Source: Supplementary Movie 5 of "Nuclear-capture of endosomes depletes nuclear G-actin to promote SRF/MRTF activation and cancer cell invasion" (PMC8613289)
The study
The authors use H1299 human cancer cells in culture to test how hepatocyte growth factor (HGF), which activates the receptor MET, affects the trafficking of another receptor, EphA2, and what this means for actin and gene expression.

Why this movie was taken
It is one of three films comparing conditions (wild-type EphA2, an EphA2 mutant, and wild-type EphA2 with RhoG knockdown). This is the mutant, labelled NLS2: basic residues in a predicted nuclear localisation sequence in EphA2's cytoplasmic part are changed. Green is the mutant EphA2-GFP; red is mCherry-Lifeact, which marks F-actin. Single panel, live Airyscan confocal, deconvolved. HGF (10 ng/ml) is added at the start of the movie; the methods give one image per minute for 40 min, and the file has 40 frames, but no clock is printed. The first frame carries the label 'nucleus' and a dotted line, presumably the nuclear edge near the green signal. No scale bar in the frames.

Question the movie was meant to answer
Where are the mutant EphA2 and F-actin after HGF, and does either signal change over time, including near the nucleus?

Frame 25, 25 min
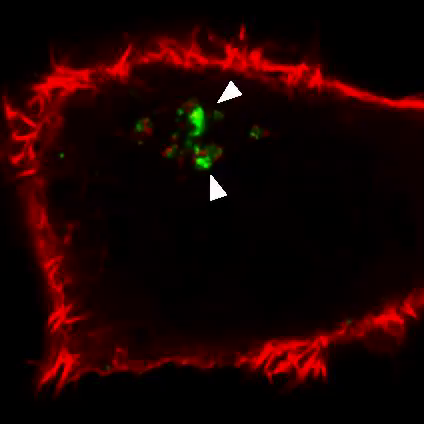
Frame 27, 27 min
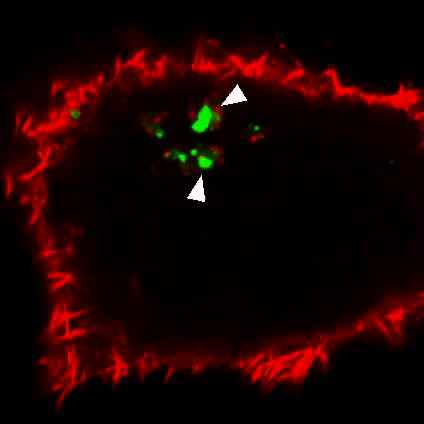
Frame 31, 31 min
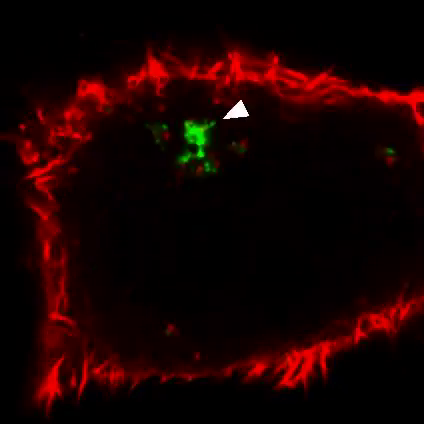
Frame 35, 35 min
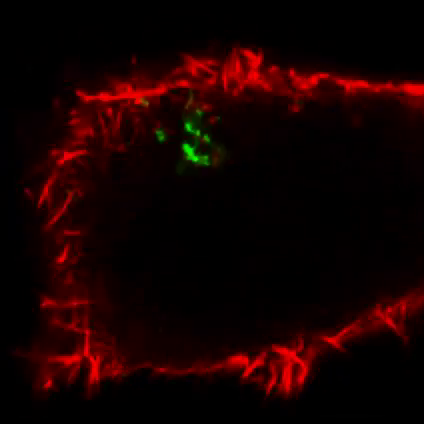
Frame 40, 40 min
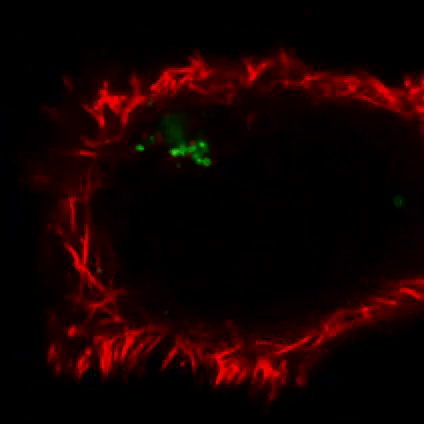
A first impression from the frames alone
Hub shifts toward branched, rod-like EphA2 bodies after its Lifeact patches fade. In the first half the bright EphA2 stores are mainly rounded or lobed. After the Lifeact patches drop at 28 min, the core becomes branched with a beaded stalk at 31 min and several distinct rods at 36-38 min, when Lifeact there is sparse. In other cells, losing branched actin from endosomes impairs scission and leaves receptor in elongated tubules. The order here fits that idea, and would make the actin patches a possible control on hub shape. It is only a temporal association, and an arm-like band also occurred at 10-11 min.

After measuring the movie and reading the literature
Receptor cluster thins late; actin link unsupported
In one cancer cell, a cluster of mutant EphA2 receptor beside the nucleus looks thinner and rod-like in the last six frames, but the measurements do not support loss of nearby actin as the cause and a change in the imaged slice is as good an explanation.

Two tests this claim needs cannot be run here: a z-stack to exclude a change of focal plane, and a second cell with the mutant receptor. The change is seen in 1 of 1 mutant cell and in 0 of 4 other cells, all with wild-type EphA2.

In that one cell, the EphA2 cluster beside the nucleus looks different at the end. Thin rods and a Y-shaped body are clear in four frames, 35-38. The widest part of the cluster falls from about 14 to 9.5 pixels, and this holds when late frames are brightened to early saturation or when the brightest 300 pixels are compared. The thinning in the recorded image is therefore not only a display effect.

The claim that early stores were rounded does not hold. Branches and bands occur at frames 3-4, 6 and 12-13. Aspect ratio is as high early as late; a rise over the middle of the film weakens once saturation is matched.

The actin link is not supported. Lifeact beside the cluster is lower from frame 28, but the step resembles earlier swings, the cluster stays compact for minutes, and Lifeact partly returns as rods appear. In frames 2-30 patch level does not predict later elongation at any lag. Some results point the other way: whole-film lag correlations exist, though they rest on the single late change. With RhoG knockdown, perinuclear Lifeact falls and EphA2 becomes rounder puncta. The single CK-666 cell in the paper keeps a compact EphA2 cluster, at low magnification. Elsewhere, elongated structures after Arp2/3 loss proved to be crescents on large endosomes, and excess branched actin can also stall fission.

The rods coincide with a change in the image: saturated green collapses after frame 30 and the cluster almost vanishes at frame 34, then returns in another form. I infer, at about even odds, that a changed, dimmer section through a branched moving cluster exposes its arms. This has weaknesses. The edge and nuclear signals that shift late had similar values earlier with a thick cluster, red correlation shows no jump, and cortical sharpness rises. Real remodelling in this cell, independent of actin, remains a serious rival at about 30%.

The paper already plots low perinuclear Lifeact for this mutant. It does not describe EphA2 shape in the passages read, and its stills stop at 24 min. This is a weak lead about one cell, not a finding.

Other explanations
1. Genuine remodelling of the EphA2 compartment in this cell, independent of actin (about 30%). For: thinning survives intensity matching; rods or branches in 4 consecutive frames; plane-change signs are not specific. Against: one cell, six frames, coincident loss of green signal, no repeat.
2. Loss of branched actin impairs scission and leaves tubules (about 8%). For: order of events; whole-film lag correlations; frames 12-13, with an arm-like band, have fairly low patch/cortex (0.117, 0.115). Against: elongated frames 4, 6, 9 have high patch/cortex (0.17-0.18); no lagged elongation in frames 2-30; patches partly recover at 35-37 as rods appear; siRhoG EphA2 becomes rounder with less Lifeact; the one CK-666 cell in the paper keeps a compact granular EphA2 cluster, low magnification, 20 min. Authors' arrows, defined as actin increase near EphA2, continue to frame 33.
3. Common cause: bleaching, defocus or drift lowers both colours (about 12%). For: patch signal correlates with green hub area (rho 0.52, p = 0.0007); red falls through the film. Against: patches lose about a third, cortex about 10%; sharpness rises.
4. Rows of unresolved separate vesicles: a reading of the shapes compatible with 1-3; frames 35 and 40 look beaded.
5. Saturation alone: rejected for width, not for elongation.

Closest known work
Nearest opened: PMC3380866 (passages). Same: elongated endosomal structures after loss of branched actin. Differs: Arp2/3 depletion or latrunculin, WASH marker, enlarged endosomes; its time-lapse shows crescents on large endosomes rather than fine tubules, which weakens the reader's reading. Left as new: only an uncontrolled late thinning of NLS2 EphA2 in one cell.
PMC9274145 (passages). Same: endosomal actin tied to bud fission. Differs: excess branched actin stalls fission; CK-666 clears bud actin within 30 s, unlike a 7 min lag.
PMC8613289 (source, passages opened): same cell and Lifeact decline; no EphA2 shape analysis.
PMC5179261, PMC8265274, PMC8047104: search listings only, not opened (tubule measurement; reviews of endosomal actin). The searches returned no report on EphA2 rods and actin; they cover titles and abstracts only.

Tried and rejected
Steady rise in elongation over time: rho 0.03. Patch-to-elongation lag inside frames 2-30: none. Saturation as the whole explanation: rejected for width, retained for elongation. Splice or repeated frame: no near-zero difference or correlation jump. Bleaching alone for the Lifeact drop: cortex falls too little. First patch measure did not exclude cortex; replaced in a check. Detection check: the shape measure finds the visible bands at frames 4, 6, 9, 12, but can also merge puncta (movie 4). Arrowheads are masked; they hide some pixels up to frame 33. Could not be run: focus check by z-stack, repeat in another NLS2 cell. Movie 3 was not opened.

